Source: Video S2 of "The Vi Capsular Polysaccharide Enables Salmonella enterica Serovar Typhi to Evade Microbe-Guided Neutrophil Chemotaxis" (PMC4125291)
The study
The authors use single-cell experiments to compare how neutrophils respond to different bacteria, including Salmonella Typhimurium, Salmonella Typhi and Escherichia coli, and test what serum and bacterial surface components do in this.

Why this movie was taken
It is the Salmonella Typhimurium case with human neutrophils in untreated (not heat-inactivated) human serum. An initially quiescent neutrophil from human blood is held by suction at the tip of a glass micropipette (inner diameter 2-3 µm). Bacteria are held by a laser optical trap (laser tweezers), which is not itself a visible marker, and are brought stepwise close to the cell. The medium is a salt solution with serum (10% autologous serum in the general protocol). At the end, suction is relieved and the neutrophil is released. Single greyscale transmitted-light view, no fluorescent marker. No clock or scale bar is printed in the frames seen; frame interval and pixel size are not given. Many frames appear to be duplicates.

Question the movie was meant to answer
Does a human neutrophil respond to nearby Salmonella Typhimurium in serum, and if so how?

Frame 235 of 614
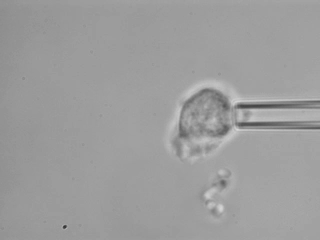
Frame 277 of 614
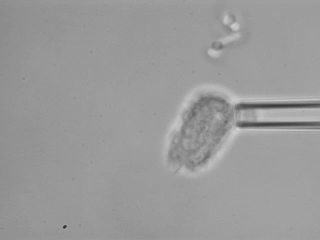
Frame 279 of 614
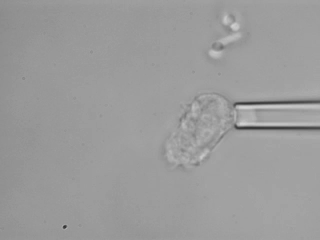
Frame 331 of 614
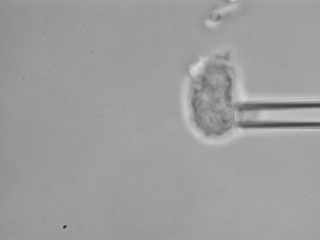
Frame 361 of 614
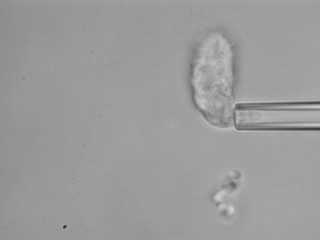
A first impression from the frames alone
Two routes through the switch: overlapping fronts, or collapse to a nearly round cell first. In some switches a new ruffle rises while the old front still stands (210-235, 279-298). In a later one the cell is almost round and smooth, with only a small flank tag, although the bacteria are already close (455), and only afterwards extends a column (473). One cell therefore uses both orders. Simple competition for actin predicts overlap. Global inhibition or loss of attractant support predicts collapse first. The route may depend on how mature the old front is, or on the path and speed of the bacteria: at 439 the old front had little time to be filled by the body.

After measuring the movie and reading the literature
Old cell front sometimes vanishes before new one
In one held neutrophil, moving trapped bacteria to a new side made the new front appear beside the old one in 4 of 6 scored moves, while in 1 of 6 the cell first became almost round, with a small leftover tag, before growing the new front.

Limits first: this is one cell with six scored relocations, scored by eye in one focal plane. Cause was not tested, and independence of the two processes could not be.

A neutrophil that has built a front towards bacteria must dismantle it when they move. The first reader proposed two orders: new front while the old one stands, or collapse to a round cell first. Both appear, in unequal numbers.

Overlap occurred in 4 of 6 moves. A lower lamella appeared at 211-213 while the upper front lasted until 221; a flank ruffle rose at 279 and the lower front lasted to about 290; a lower veil appeared at 375-377 with the old tip trailing to about 382; and a close, short move near 530 did the same. One move, 119-137, was borderline. In one, the cell was nearly round by 455-457 and a ruffle came at 459-461, about 20 frames after the bacteria arrived. Even here a small tag of the old front remained, so a strict reader would count no complete collapse.

Among the five up/down moves, new-front start minus old-front loss spreads from about -11 to +4 frames, with an intermediate. I favour a range over two programmes (about 50%). The start delay and loss time correlate only weakly (r about 0.4, n=5), which settles nothing. Rounding also occurs with the bacteria unmoved in Video S1 and probably at 149-153 here, so the one collapse may be ordinary front cycling that met a move. Front age, absence time and final distance did not mark out that switch; the first reader's idea that its front was unfilled is contradicted at 441-449.

In other human-cell movies, near-collapse first was seen in 2 of 3 relocations with E. coli and 1 of 3 with uncapsulated S. Typhi, again with small residual tags. The mouse movie was too sparsely sampled to score. Heat-inactivated serum gave no directed fronts.

The paper says only that pseudopods responded quickly to relocation; figures 1 and S2 show settled poses and maximum extension. Optogenetic work on neutrophil-like cells already describes a multi-step reversal with a tug-of-war between fronts and competing fronts. What may be left is a brief near-round stage when a natural source is taken away. Many cells, controlled absence times and three-dimensional imaging would be needed.

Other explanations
1. Spontaneous front collapse coinciding with the move (about 20%). For: rounding without relocation in S1 and probably at 149-153 here, partial withdrawal at 407-411 with bacteria in place. Against: E's collapse follows withdrawal by about 25 frames, close to C.
2. Two distinct routes set by cell state (about 10%). For: E looks different by eye. Against: A is intermediate, timings form a spread; n=1 for the second route.
3. Old-front age (about 5%). Against: onset-to-next-arrival about 50, 64, 60, 80, 64 frames for A-E; the body fills E's front at 441-449. For: E's front was remodelled at 407-431.
4. Path, speed or distance of bacteria (about 5%). Against, for A-E: absence 8-10 frames and final gap about 36-42 px (by eye) throughout. For: the closest, shortest move (F) gave a new front within about 4 frames.
5. Hidden overlap out of the focal plane in E (about 10%). Against: sharp round edge, no blurred structure at 453-459. Not excluded in one plane.
Actin competition versus global inhibition cannot be told apart from outlines.

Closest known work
Nearest paper opened: PMC8595366 (passages). Optogenetic reversal of neutrophil-like HL60 cells in channels: Cdc42 rises at the stimulated rear at once, the old front falls later, migration flips at 27 s, Cdc42 crosses at 51 s, 'tug-of-war', order of events in 78 cells. Same: overlap and multi-step reversal. Differs: light input, confined cell line, no withdrawn natural source, no round stage in the passages read. 
PMC10553818 (passages): opto-PI3K in HL-60; sites compete, back less sensitive, local Rac inhibition. It cites Gerisch and Keller 1981 on granulocyte reorientation with fMLP micropipettes, a close classical experiment not opened. 
PMC12088397 (abstract only): pseudopods compete for finite actin.
Left as new: at most, a brief near-round stage in some re-aimings by real bacteria (1 of 6 here). Only three searches were made, so earlier reports are possible.

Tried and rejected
Automated protrusion area above and below the largest inscribed disc jumped with disc placement and focus: no usable timing. Its printed table was cut off after 439, so the E and F rows were not seen; E relies on the a check plot and checks. Segmented area is biased by halo and the pipette cut. The bacterial tracker lost bacteria at 123-135 and 531-559, so arrivals were read from frames. Front age, absence time and final distance did not separate E from the other switches. Not run: blinded second scoring, even-numbered file frames, full-rate scoring of S8, pixel matching of figure 1B to frames.
Results against clean categories: residual tag in E; A borderline; S1 keeps small ruffles and a lower tip at 220-235; S6 at 188-196 has small tags and a transient ruffle facing away from the bacteria; rounding without relocation in S1.

